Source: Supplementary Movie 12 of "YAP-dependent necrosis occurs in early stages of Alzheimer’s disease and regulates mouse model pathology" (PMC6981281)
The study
The authors examine neuronal death in mouse models, human brain tissue and human iPSC-derived neurons. The mutant iPSCs carry the APP KM670/671NL mutation, on one or both copies, made by genome editing of a normal line, so the lines share a background.

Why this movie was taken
It belongs to a set comparing normal, heterozygous and homozygous neurons, untreated or treated. From the file order this should be homozygous mutant neurons given sphingosine-1-phosphate (S1P, 20 nM, applied six days before staining); the available legend is cut off, so the genotype is inferred. Red is ER-Tracker (endoplasmic reticulum, ER); green is BTA1 (intracellular amyloid beta); overlap can look orange or yellow. The grey image appears to be transmitted light. Single panel, 60x objective. The methods give 30 min between images for up to 48 h; no clock or scale bar is visible in the frames shown, so this clip's span is unsure.

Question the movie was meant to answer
In S1P-treated mutant neurons, what happens over time to the ER, the amyloid-beta signal, and the shape and survival of the cells?

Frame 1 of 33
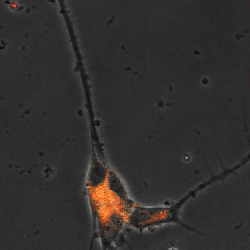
These are human iPSC-derived neurons, probably homozygous for the Swedish APP mutation, which favours β-secretase cleavage and so raises amyloid-beta production. APP is made and folded in the ER before moving through the secretory pathway, so ER-Tracker and BTA1 together ask whether amyloid builds up in or near a compartment that also handles calcium and protein quality control. S1P acts through G-protein-coupled receptors and, in other cells, can activate the pro-survival co-activator YAP. The experiment tests whether treated neurons keep their ER and membranes intact, or whether the ER swells and the cells die.

At the start, the neurons look alive and attached. Two or more somata seem to be packed together, with a smaller one beside them; their outlines are smooth and unblebbed, and their long neurites are continuous. The large group holds a dense perinuclear mass where ER-Tracker and BTA1 overlap, so amyloid already lies in or close to the ER, though this resolution cannot place it in the lumen. The smaller soma carries weaker, more ER-Tracker-dominated signal near its neurite base. Two label-free ovals at the neurite end are probably nuclei, one with a nucleolus-like spot, but vacuoles remain possible. No clear ER ballooning is visible yet.

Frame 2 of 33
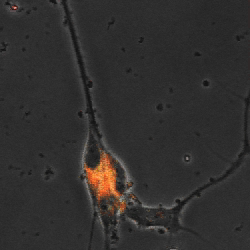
The clustered neurons are alive and moving: their somata advance together toward the long neurite, while debris on the substrate hardly shifts, so stage drift does not explain it. The ER- and BTA1-rich mass travels with the label-free ovals, and tapered processes stretch out behind. This resembles somal translocation, in which, in other neurons, microtubule motors and actomyosin bring nucleus and organelles along a leading process; pulling by neurite tension is also possible.

One oval is now narrower and pressed against the membrane but keeps its dark spot, and a third with a similar spot is clearer behind the mass. This favours nuclei of several packed cells over vacuoles. ER and amyloid signals remain compact and overlapping, without obvious ballooning.

The smaller neuron loses most of its ER-Tracker-dominated signal, yet its outline and neurite stay intact. Its ER may have moved out of focus or lost dye; rupture is not evident.

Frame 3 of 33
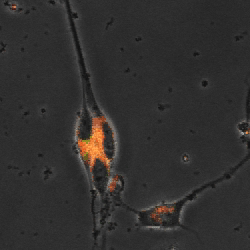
The clustered neurons keep translocating along their leading neurites and pull clear of the smaller neuron. Their shared boundary has thinned to a fine process, which suggests adhesion or a neurite under tension rather than fused cytoplasm. Two leading processes now separate at the front of the cluster, and three elongated label-free ovals move with it, strengthening the reading of several packed neurons, each with a nucleus. ER-Tracker and BTA1 still fill the cytoplasm between these nuclei. The overlap looks slightly yellower, but one interval cannot separate more amyloid from a change in focus or cell thickness.

ER-Tracker-dominated signal returns in the smaller neuron as a curved band, so its earlier dimming was not lasting ER loss; focus or cell-shape change is more likely. Its soma is compact but its membrane and long neurite remain intact.

A small rounded body with ER-Tracker signal stays at the cluster's rear, on the connecting process. It could be a retracting process end, a cell fragment or a bleb; the somata themselves show no ballooning.

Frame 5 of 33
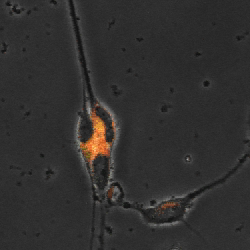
The clustered neurons now advance unevenly, with one nucleus moving while its neighbours nearly hold position. The nucleus at the outer flank slides to the base of the thicker leading process and bends around the ER- and BTA1-rich mass, while the other two barely move. This independent movement supports separate neurons packed together. Microtubule motors or actomyosin probably move and deform the nucleus, although crowding could also bend it. Behind the cluster, the trailing processes become straighter and cleaner, as expected under tension.

The ER-Tracker and BTA1 signals reshape around the nuclei but stay bright and compact; their small hue changes are no larger than frame-to-frame flicker, so amyloid build-up is not shown.

The rounded body slips back relative to the cluster and now resolves as a clear-centred ring with a weakening ER-Tracker crescent. This favours a bleb or vacuolated fragment over a simple retracting tip. The smaller neuron goes from boxy to spindle-shaped and its ER-Tracker band shrinks again, but its membrane and main neurite remain intact.

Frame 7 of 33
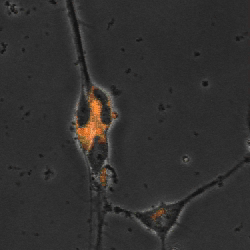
The clustered neurons translocate out of step. First the outer-flank nucleus, at the base of the thicker leading process, almost holds while its two neighbours move up behind it; then it jumps ahead, nearly twice as far as the nucleus beside it. Alternating steps like these are what intermittent motor or actomyosin pulling in separate cells would produce. The rear nucleus gains in both steps and wedges into the ER- and BTA1-rich mass, probably squeezed as the rear catches up. The mass stays compact, with a BTA1-richer patch persisting on one flank, so neither ER ballooning nor net amyloid gain is evident.

The clear-centred body follows the cluster and keeps its ER-Tracker crescent while its ring opens against the rear. The connecting process now meets a trailing neurite below it, so the body belongs to the cluster rather than to that link. A small ER-Tracker-positive bud appears on the flank and slips backward as the soma passes: a bleb, or a membrane tag held by the substrate.

The smaller neuron gains a thicker process and becomes triangular, with its ER-Tracker signal condensed. Such remodelling suggests a working cytoskeleton and, probably, new traction rather than collapse.

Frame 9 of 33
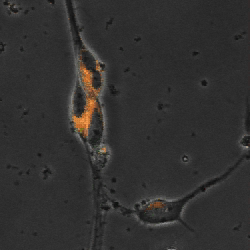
The neurons of the cluster are separating while they translocate. The leading cell pulls ahead first, as the left-flank nucleus slips back slightly and the rear one barely advances; then all three move forward together. A waist with a visible membrane edge now lies between leader and followers. The ER- and BTA1-rich mass is drawn out through it, so what looked like one mass is probably cytoplasm of adjacent cells. The signal thins there without ballooning, and the BTA1-richer patch shrinks, giving no sign of net amyloid gain.

The leader's bent nucleus now appears as two ovals divided by a narrow constriction, either one lobed nucleus or two, so the count of three nuclei is uncertain. Its flank bud now travels with the cell instead of slipping back, so it is attached to the leader. The clear-centred rear body compacts against the cluster, perhaps by resorption or collapse.

The smaller neuron loses its lower process, becomes a spindle, then plumps into an oval. Released traction probably explains this better than lethal swelling, since its membrane, main neurite and ER signal persist.

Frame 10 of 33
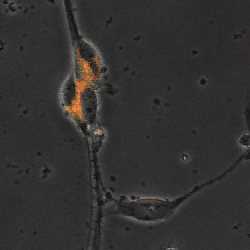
The followers catch up with the leading neuron, so the cluster shortens and the waist fills in; the separation I described was temporary stretching. The rear nucleus advances farthest, between one and a half times and twice as far as the leader's, and the left-flank nucleus is pushed outward, bulging the membrane. This fits intermittent nuclear pulling, perhaps with rear contraction. The ER- and BTA1-rich cytoplasm is squeezed into a narrow band between the follower nuclei, without ballooning or clear amyloid gain.

The rear body is dragged along and drawn into a granular tail, keeping a small spot where ER-Tracker and BTA1 overlap. This suggests it is attached, not shed. The flank bud slips back along the leader, so it is only loosely carried.

The smaller neuron withdraws its short process and slides toward the cluster's trailing neurites as its link to them shortens. Its soma returns to a spindle and its ER-Tracker signal thins, but membrane and main neurite persist: traction, not lethal swelling.

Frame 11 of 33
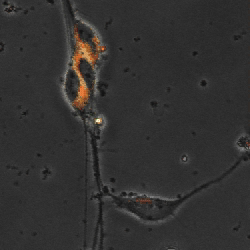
The rear follower's nucleus now overtakes its neighbour. It slides past the left-flank nucleus and stops just behind the leader's ER-rich cytoplasm, while the flank nucleus advances only a little and the leader moves forward an intermediate distance. Such passing is hard to explain by the whole group being towed, so each cell probably pulls its own nucleus, with sliding between the packed cells.

The ER- and BTA1-rich cytoplasm is moulded into an S-shaped band between the nuclei, with a lobe left behind them. The leader's patch looks paler, so BTA1 may be relatively higher there, but earlier shifts of this kind reversed. There is no ballooning.

The flank bud keeps pace with the leader and shows ER-Tracker signal again, so it is better attached than I suggested. The rear body rounds into a refractile bead with intense ER-Tracker and BTA1 overlap, perhaps a condensing fragment, though its refractility may add brightness.

The trailing neurites pull apart into taut strands. The smaller neuron stays intact and linked to them.

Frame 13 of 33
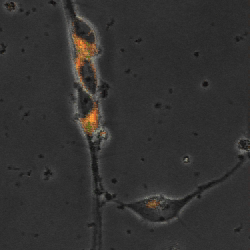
The flank neuron reverses, sliding backward and inward onto the trailing neurites, first slightly and then in a larger step, while the leader edges forward. The three nuclei now lie nearly in single file. Since the middle nucleus retreats less, this again suggests separate control of each cell. Rearward traction by the trailing process is probable; release from crowding could contribute.

A sharp diagonal membrane edge now divides the middle and rear nuclei and breaks the S-shaped band, so the lower ER- and BTA1-rich lobe probably belongs to the former flank neuron. Small BTA1-dominant specks appear in both masses, and the smaller neuron's patch gains overlap. A simultaneous change in one frame may be focus or image processing, so amyloid gain remains unproven; ER ballooning is absent.

The rear body loses its intense signal and turns granular, so refractility probably exaggerated its earlier overlap. The leader's bud loses ER-Tracker signal. The trailing strands draw together into a bundle, and the smaller neuron shifts away on a thinned link, its membrane intact.

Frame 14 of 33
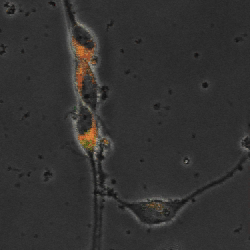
The neurons now retreat together, the followers about twice as far as the leader, while nearby debris barely moves. The middle and rear nuclei slip back almost equally, so this step fits a shared pull from the trailing processes better than separate nuclear control. Loss of grip at the front would look similar. The leader lags, and the ER-rich cytoplasm between it and the middle cell is drawn into a narrow waist.

The trailing bundle splits into two parallel strands. One leaves the rear soma; the other appears to continue the middle cell's tapered tail past its neighbour to the granular rear body, which may therefore belong to the middle cell.

BTA1-dominant signal persists and widens at the rear cell's trailing pole but disappears from the leader, so local redistribution or focus is as plausible as amyloid gain. ER ballooning is absent. The leader's bud regains ER-Tracker signal. The smaller neuron flattens between its two processes, its ER-Tracker patch fading and small vacuole-like rings showing, but its membrane remains intact.

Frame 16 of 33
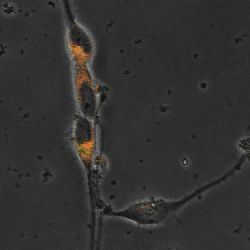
The retreat comes in one burst and then stalls. All three neurons first slip back, the middle and rear slightly farther than the leader; then the leader recovers part of its loss, the middle cell stops and the rear one only creeps on, stretching the chain again. The small neuron's junction and the granular body slide back in the same burst, so tension in the trailing bundle or lost grip at the front probably moved everything, before the leader pulled again.

The middle and rear somata now meet at a narrower, pinched border, while a straight strand, probably the middle cell's tail, runs past the rear cell. ER-Tracker and BTA1 signal thins at the leader's waist, then fills in again. The rear cell's BTA1-dominant patch shrinks to a speck, favouring redistribution or focus over sustained gain. ER ballooning is absent.

The leader's bud disappears; an ER-Tracker spot by the clump beside the middle cell may be the same bud. The smaller neuron becomes a spindle drawn toward the bundle on a thicker link; its ER-Tracker signal narrows to a streak, but its membrane holds.

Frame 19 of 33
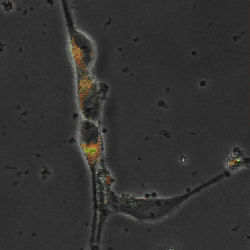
The rear neuron gathers BTA1 signal at its trailing pole. What was a speck persists, then widens and brightens to two to three times the BTA1 level around it, which weakens my earlier preference for a passing focus change. That cell's total BTA1 signal does not rise, however, so amyloid-containing membrane is probably being clustered there as the cell moves, and net accumulation is not shown. The surrounding ER stays compact, without ballooning. Across the cluster, ER-Tracker signal has faded to about half its starting level, most visibly in the middle soma, where it turns faint and mottled; BTA1 has fallen less. Bleaching or dye loss would do this without any loss of ER.

The chain stretches, then shortens: the rear soma and the middle cell's tail end slip back while the leader holds, the rear recovers most of its loss, and only then does the leader retreat. The middle soma becomes shorter and blunter between them, its nuclear outline obscured by granules, and its border with the rear cell stays distinct.

The smaller neuron broadens onto the trailing bundle, its link almost absorbed. Its far neurite straightens as the granular body at the end is drawn inward, now showing ER-Tracker and BTA1 signal, which suggests tension along the neurite. Its somatic ER-Tracker streak is lost and stays absent, so reduced ER labelling or flattening out of focus is possible; the membrane remains intact.

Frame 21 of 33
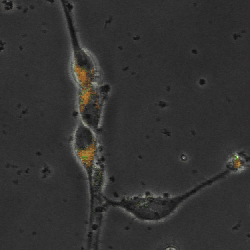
The neurons retreat again, out of step at first. The leader slips back while the rear nucleus creeps forward; then all three move rearward, the leader farthest, so the chain shortens. Loss of grip by the leading process, or recoil of its stretched waist, probably explains this. The leader's ER settles behind its nucleus and its flank membrane fans out against the middle cell. The border between middle and rear cells turns sharply diagonal as the two wedge past each other, supporting sliding between separate cells.

The rear neuron's BTA1 patch nearly disappears, then returns smaller and weaker, while the cell's total BTA1 hardly changes. Such a quick loss and return fits redistribution or focus rather than amyloid being made or cleared. ER signal stays compact, without ballooning.

The smaller neuron stays broadly attached, then pulls off the bundle to a thin link and plumps up. Sparse granular signal remains and its membrane holds, so it has released or lost adhesion rather than ruptured. The granular body beside the rear cell loses its ER-Tracker spot, whereas the far neurite's end body keeps both signals.

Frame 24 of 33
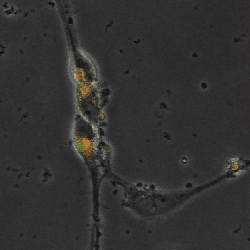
The followers resume translocation, mainly in one burst. After a brief hold, the rear neuron jumps forward most, the middle cell follows less and the leader hardly advances; then all stall. The granular body and the smaller neuron's junction move forward in the same step, so rear contraction or pull on the trailing processes probably carries them. The two trailing strands zip together near the somata, probably by adhesion under the new geometry.

The rear neuron's BTA1-rich patch is present in each frame, shifting to the outer flank while widening, shrinking and widening again. BTA1 there is about twice that in the rest of the cell's labelled cytoplasm and ER-Tracker is lower, so it may be an amyloid-containing compartment lying beside the ER. The cell's total BTA1 does not rise, and a patch this small and changeable cannot yet be called lasting. ER signal stays compact, without ballooning, and a border now divides leader from middle cell.

The smaller neuron is first drawn into a triangle, then flattens abruptly, its outline fading and its linked side turning granular and notched. Spreading under traction is plausible, but with little ER-Tracker signal left, early degeneration is possible; its outline remains continuous. A small ER- and BTA1-positive bead on the middle cell's flank may be a bleb or fragment.

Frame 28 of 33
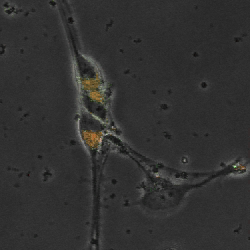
The smaller neuron contracts instead of continuing to spread. First its junction with the cluster remodels into an arch with paired strands. Then a gap opens between its soma and a straight neurite strand above, and finally the soma draws into a compact polygon while its free process withdraws to thin filaments. Adhesion loss along the strand and cortical contraction would explain this. Its membrane stays continuous, so rupture is not seen, but with ER-Tracker no longer detectable in its soma, slow degeneration remains possible. The end body's signal drops out and returns, so it is unreliable.

In the last step the arch straightens and the clustered somata shift sideways toward the smaller neuron, suggesting tension through that link. The rear neuron creeps forward while the leader finally slips back, shortening the chain. The leader's ER resettles behind its nucleus.

The rear BTA1 patch breaks up and stays absent, so the amyloid-containing compartment I suggested did not last as one cluster; dispersal or focus could account for its loss. The cluster's ER remains compact, without ballooning, as its ER-Tracker signal keeps fading.

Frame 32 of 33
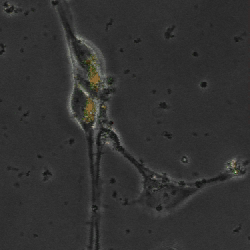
The clustered neurons resume translocation, this time over several successive steps rather than in one jump. After a small first advance, all three move up the leading process; the rear cell gains most and the chain shortens. The arch-shaped junction with the smaller neuron hardly follows, so the somata slide past it, and the tension I inferred through that link does not hold them back. The trailing strands lengthen and part near the somata.

The rear cell's ER moves faster than its nucleus, changing from a block behind it to a strip along its flank. Motor transport or squeezing as the soma shortens could do this. The ER signals look narrower and more mottled, with relatively more BTA1, but only because ER-Tracker fades faster: BTA1 itself falls by about a quarter over these frames and ER-Tracker by about a third. Amyloid gain is therefore not what shifts the balance. No ballooning is evident. Granular, bleb-like bodies persist on the cluster's flank.

The smaller neuron flattens into a triangle and the gap below its strand closes, probably by re-adhesion. Its far neurite looks beaded and its end body loosens into granules, so slow degeneration remains possible, without visible rupture.

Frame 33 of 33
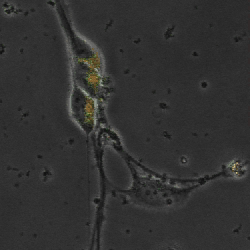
The neurons now rearrange their processes while the clustered somata barely advance. The two thick trailing strands zip into one cable that bows toward the smaller neuron and parts again farther back, leaving only a hair-thin filament at the rear soma's tip. Lateral tension and neurite adhesion probably drive this. The thick strand I assigned to the rear cell may therefore be another neurite that ran against it, although rapid thinning of its own tail is possible.

The smaller neuron stays flat and extends a fine process to the cable, which may supply the sideways pull. Its soma separates again from the strand above, so last frame's re-adhesion was brief. Its membrane remains continuous, but with ER-Tracker signal reduced to specks, its health stays uncertain.

The leader's ER spreads across its rear, and a membrane edge separates it from the middle cell's ER. The clustered cells end the movie intact, without ER ballooning or demonstrated amyloid gain. This fits S1P protection, but only the untreated comparison could show it.

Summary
Taking the stated 30-min interval, which this clip does not confirm, the movie spans about 16 h. The clustered cells behave as living, migrating neurons: each probably moves its nucleus along a leading process using microtubule motors and actomyosin, while adhesion and trailing processes resist. The packed group advances in unequal, often out-of-step bursts (frames 1–11, 0–5 h), and its nuclei squeeze past one another. By frame 13 (6 h) three neurons lie in single file, each with ER beside its nucleus. They then mostly slip back (frames 14–21, 6.5–10 h), advance again around frames 23 and 29–32 (11 and 14–15.5 h), and end intact. Their ER-Tracker and BTA1 signals largely overlap and are remoulded as the cells move. Both fade through the movie: ER-Tracker in the cluster is at about half by frame 17 and a quarter at the end, BTA1 at about half at the end. The smaller neuron repeatedly changes shape, loses almost all somatic ER-Tracker signal by frame 17 (8 h), and ends flat beneath a bridging strand, its membrane continuous but its health uncertain.

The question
The movie answers this partly. All three clustered neurons survive with smooth membranes, and their ER stays compact without ballooning (compare frames 1, 13, 21 and 33). Amyloid-beta signal is present from the start. Small BTA1-rich patches form and vanish in the rear cell (frames 16–25) while that cell's total BTA1 does not rise, so they are local clustering. The balance tips toward BTA1 gradually because ER-Tracker fades faster. In other mutant movies of the set both signals also fade, by roughly 40–55%, so bleaching or dye loss probably contributes; neither accumulation nor clearance is shown. The smaller neuron is the exception: it loses ER signal and flattens without visible rupture, so degeneration cannot be excluded. In the untreated homozygous movie (Movie 9), by file order, a soma rounds up, its neurites break up, and a clear balloon stands out from it by frame 17; nothing like that happens here. With three or four cells in one field, this contrast is consistent with S1P protection but cannot demonstrate it.

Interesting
First, the clustered neurons migrate and slide past each other, with nuclei sometimes moving independently (frames 5–13). They may be immature, or S1P may stimulate motility through Rho signalling. I am confident of the movement, not the cause. Track nuclei with and without S1P, receptor blockers or blebbistatin, and stain for doublecortin.

Second, the smaller neuron loses ER-Tracker signal while its outline persists (frames 3–17), well ahead of the fading in the cluster. This could mean ER loss, dye loss or flattening out of focus, and it might be an early, slow degeneration or a different cell type. Confidence is high that signal falls, low on cause. Use a genetically encoded ER marker, z-stacks, a viability dye and neuronal staining.

Third, granular bodies carry ER-Tracker and BTA1 signal beside the cluster and at the far neurite's end (frames 7, 21, 33). They could be blebs, shed fragments or dying cells that transfer amyloid. Confidence is low, because refractility may add signal. Test with membrane and amyloid-beta labelling, annexin V and electron microscopy.

